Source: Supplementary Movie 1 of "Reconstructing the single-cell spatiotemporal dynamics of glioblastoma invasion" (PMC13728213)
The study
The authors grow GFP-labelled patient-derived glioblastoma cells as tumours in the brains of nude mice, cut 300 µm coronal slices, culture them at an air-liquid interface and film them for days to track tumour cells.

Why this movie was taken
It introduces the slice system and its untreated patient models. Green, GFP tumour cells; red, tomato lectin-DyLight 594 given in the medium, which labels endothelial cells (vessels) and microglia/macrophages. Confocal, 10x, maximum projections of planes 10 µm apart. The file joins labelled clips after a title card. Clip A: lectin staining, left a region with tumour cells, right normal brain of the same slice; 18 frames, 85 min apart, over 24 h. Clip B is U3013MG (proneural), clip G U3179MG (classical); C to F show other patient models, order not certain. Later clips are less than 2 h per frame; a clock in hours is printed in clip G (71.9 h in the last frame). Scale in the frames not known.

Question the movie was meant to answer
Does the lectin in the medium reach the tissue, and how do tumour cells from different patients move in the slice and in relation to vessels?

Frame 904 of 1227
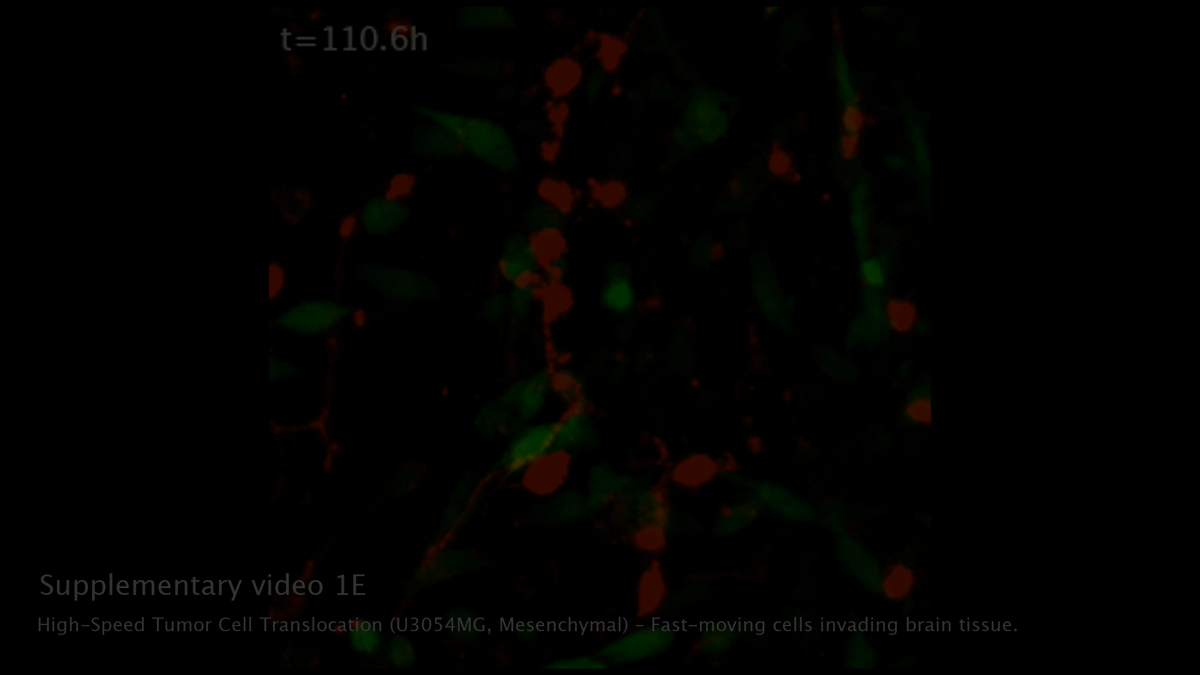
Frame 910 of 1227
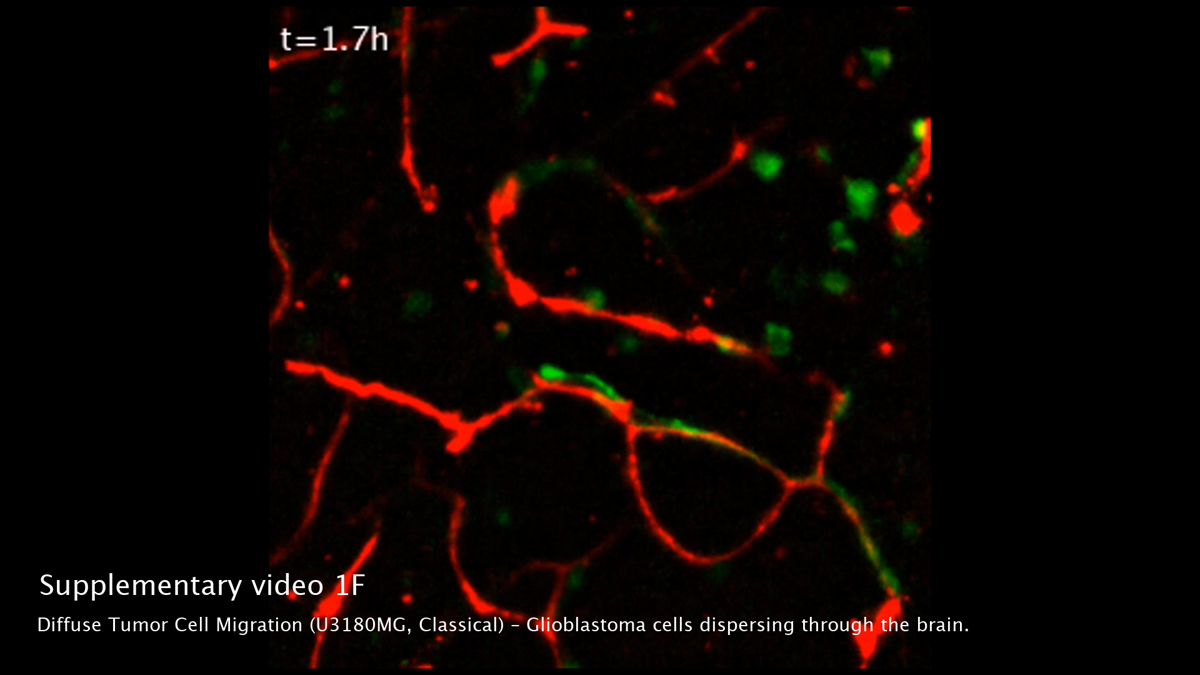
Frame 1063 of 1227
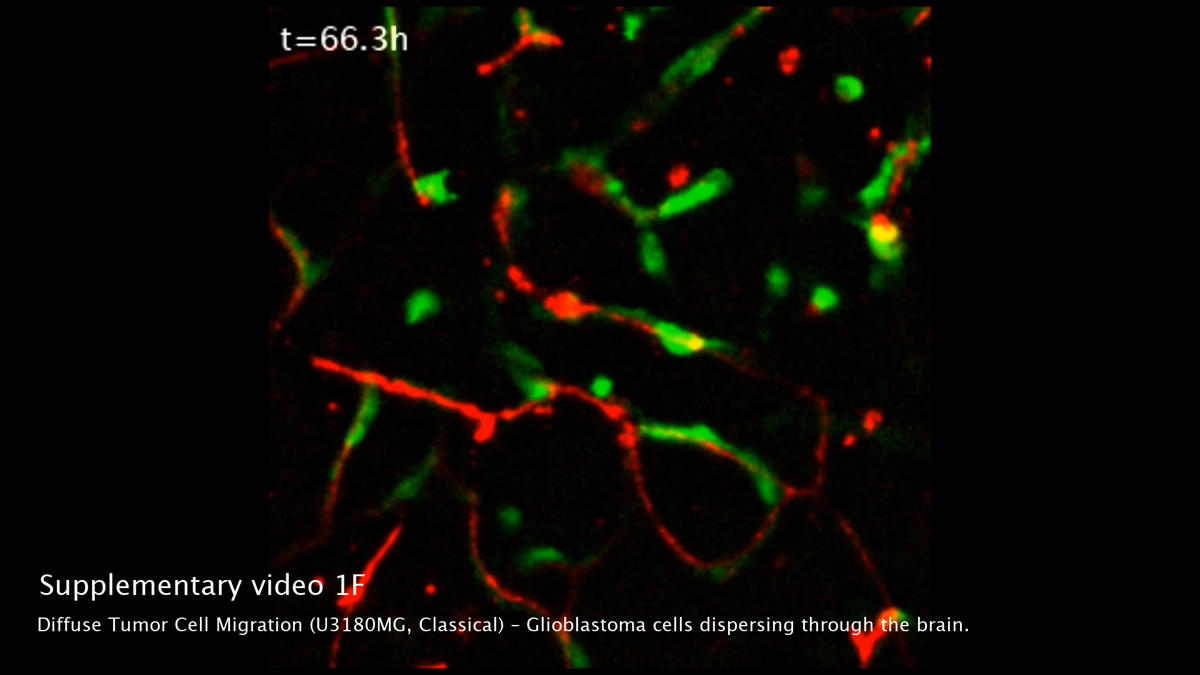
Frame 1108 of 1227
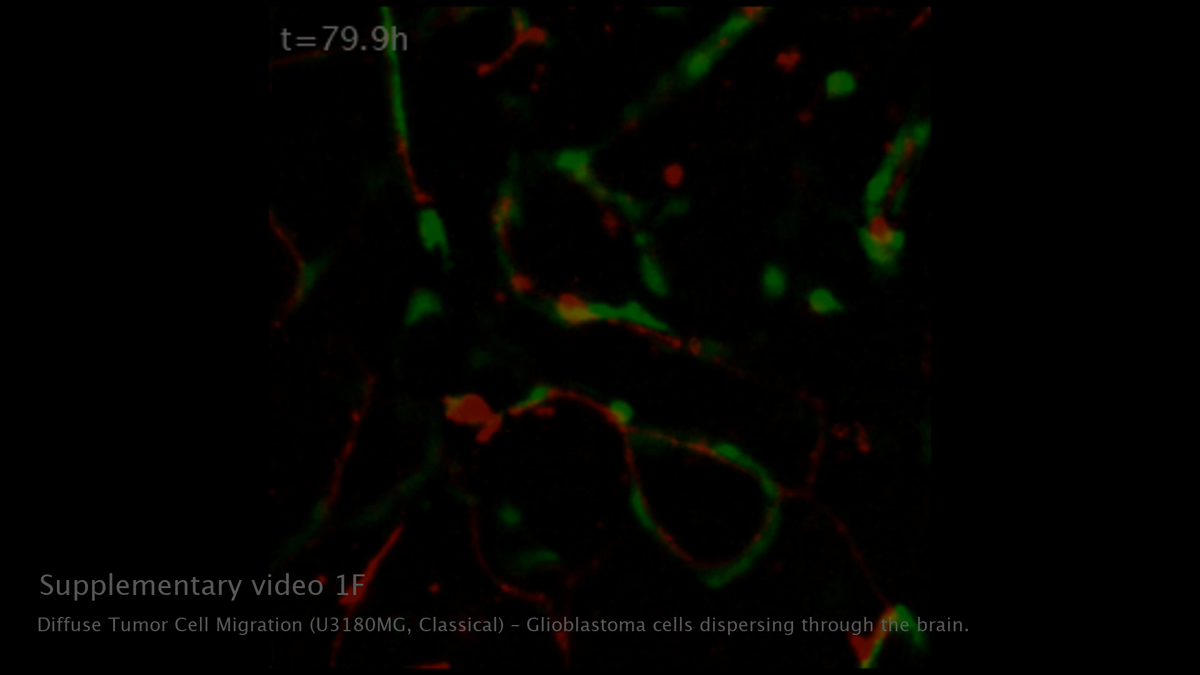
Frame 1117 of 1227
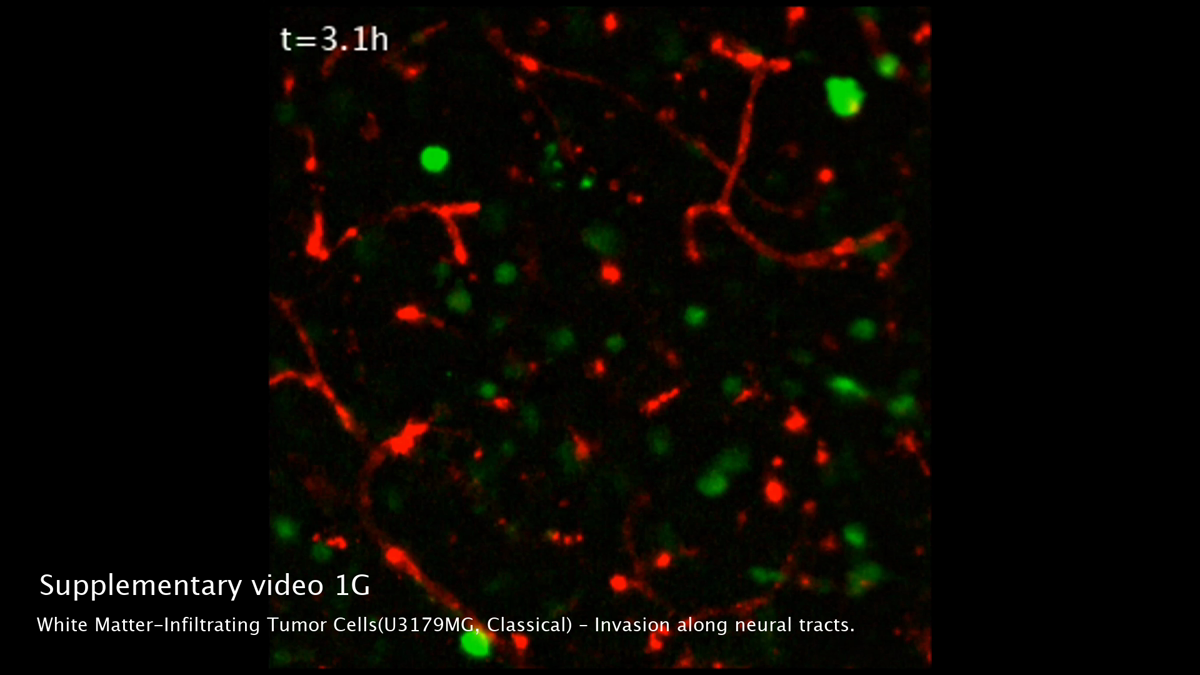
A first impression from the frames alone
Tumour cells keep a Y-shaped vessel layout after the vessel's lectin is mostly gone. Seen: a lectin-positive branched capillary is visible to about 45 h. Its lectin then fragments and largely disappears, while GFP cells lie along the same Y shape at 61-66 h and partly until 80 h. Known from other systems: basement membrane can outlast regressed endothelium. Inference: cells may be guided by empty matrix sleeves, so some invasion scored as vessel-free could be following former vessels. Lectin loss alone could also hide a living capillary.

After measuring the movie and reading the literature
Tumour cells boarded a capillary before its stain faded
In one film of one small branched vessel, glioblastoma cells mostly lay along it while its stain was still there, and both vessel and cells later shifted, so the film does not show cells following an empty vessel shell, although it cannot fully exclude it.

First, what could not be tested: no endothelial or matrix stain exists for this field, so an empty sleeve can be neither shown nor excluded. What follows concerns one Y-shaped vessel in one clip, plus a timing test in eight clips.

Glioblastoma cells often travel on the outside of brain vessels. The first reader saw a capillary in clip F lose its lectin while GFP cells kept its Y shape, and asked whether cells follow empty basement-membrane sleeves.

The outline is right. A faint branched vessel is present from the first frame, and at about 53 to 68 h tumour cells lie along three arms. Red coverage of the right arm falls from 97% to 24% by frame 1060, partly because red fades by about a third across the clip.

The order weakens the sleeve idea. Of 1,320 lost-vessel pixels in the Y that ever carried GFP, 88% had it before lectin was last seen nearby, and 8% gained it more than 6 h later. The measure leans that way, since a passing red body counts as lectin, but the frames agree: the right-hand cell lays a process along a still red arm at frames 1000 to 1018. The arm is not fixed either. Red bodies slide towards the junction, the red tip moves about 27 px by frame 1015, and the GFP edge moves about 80 px by frame 1090, mostly later. Whether the strand carries the cells is untested.

Some results go against my reading. The distal lower arm gains GFP when its lectin is nearly gone. In the Y box 24.8% of 633 pixels unoccupied at lectin loss were later entered, and a shifted-map test for clip F was borderline (p=0.047).

Comparing with background at the same distance from GFP and remaining lectin, clip F showed no excess (4.8% against 4.3%), at 4 of 4 settings. Over eight clips, two were positive (1D at every setting, 1B at three of four), five showed no clear difference and one, 3D, was negative. The positive pixels lie largely at margins of existing GFP, so growth in place is possible.

The source paper reports perivascular migration, and vessel retraction in other models. It calls the U3180MG network undisturbed, although Supplementary Fig. 9F shows a late fall to about 90%. Empty sleeves are known from regressing corneal vessels; my few searches found no report of glioma cells following them.

Verdict: a real, probably ordinary event. Staining the filmed field for CD31 and collagen IV would settle the remainder.

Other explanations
Probabilities are for each as a contributor; they can overlap.
1. Empty basement-membrane sleeve guides new cells (about 10%). For: distal lower arm; 24.8% figure above; clip 1D 0.168 v 0.052 (difference CI 0.05 to 0.21; positive at 4 of 4 settings), clip 1B 0.070 v 0.027 (positive at 3 of 4 settings). Also in 1D 39% and in 1G 58% of ever-GFP lost pixels gained GFP after lectin loss. Against: clip F 0.048 v 0.043, CI -0.03 to 0.045, no difference at 4 of 4 settings; 1G no difference; 3D below background (0.001 v 0.060). By eye, 1B/1D hits lie largely at margins of GFP already on vessels or in a cell cluster, so growth in place is not excluded. No matrix stain.
2. Lectin fades or is hidden but a living capillary persists (about 40%). For: global fade, residual line, dark red under GFP, CD13 and lectin largely coincide under U3180MG cells in another fixed slice, CD31-positive day 6 vessels in the supplement. Against: bodies on the arm move and round up.
3. Lectin-positive microglia/macrophages leaving or clearing the vessel (about 15% as main cause). For: moving red bodies; the paper identifies round motile lectin cells with microglia. Against: a continuous thin arm is also lost.
4. Pure drift, focus or splice artefact (about 3%): drift small; the frame 982 step precedes the event.

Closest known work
Nearest: PMC13728213 (source, opened at passages): same perivascular use and vessel retraction at the tumour edge. Left as new: only the per-pixel timing of GFP arrival against lectin loss, in 1 Y vessel and 8 clips, with a mostly negative result. PMC6863948 (opened at passages): collagen IV-positive, CD31-negative sleeves persist after corneal vessel regression and are not reused by endothelium after 30 days; cites tumour reuse after 7 days of anti-VEGF; endothelium, not glioma. PMC6818150 (opened at passages): U251 cells and isolectin-stained vessels in mouse brain slices; regression not covered in passages read. PMC4811501 (opened at passages): glioma slice cultures with laminin-stained vessels; no arrival-versus-loss test in passages read. PMC7012982 (abstract only): vessel co-option review. No paper on glioma cells tracking empty sleeves came up in 6 searches of open-access titles and abstracts, which is not proof that none exists.

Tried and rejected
Shifted-map test without arrival time gave strong enrichment (B 2.3, D 4.3, F 3.0 times; C 0, E 0.36, G 0.61); rejected because it cannot tell boarding before loss from after, and registration failed for E (253 px). Timed shifted-map test: B 0.085 v 0.018, D 0.199 v 0.045 (both p<0.01), F 0.065 v 0.032 (p=0.047), G no difference. Matching on distance to GFP and remaining lectin removed F, kept B and D. Threshold checks in a check. C and E of Movie 1 left out of the timed tests (little loss, failed registration). Eight post hoc clips, no multiple-test correction; blocks of 60 px, one field per clip. Fixed Movie 7 slice inspected by eye only and is a different field.

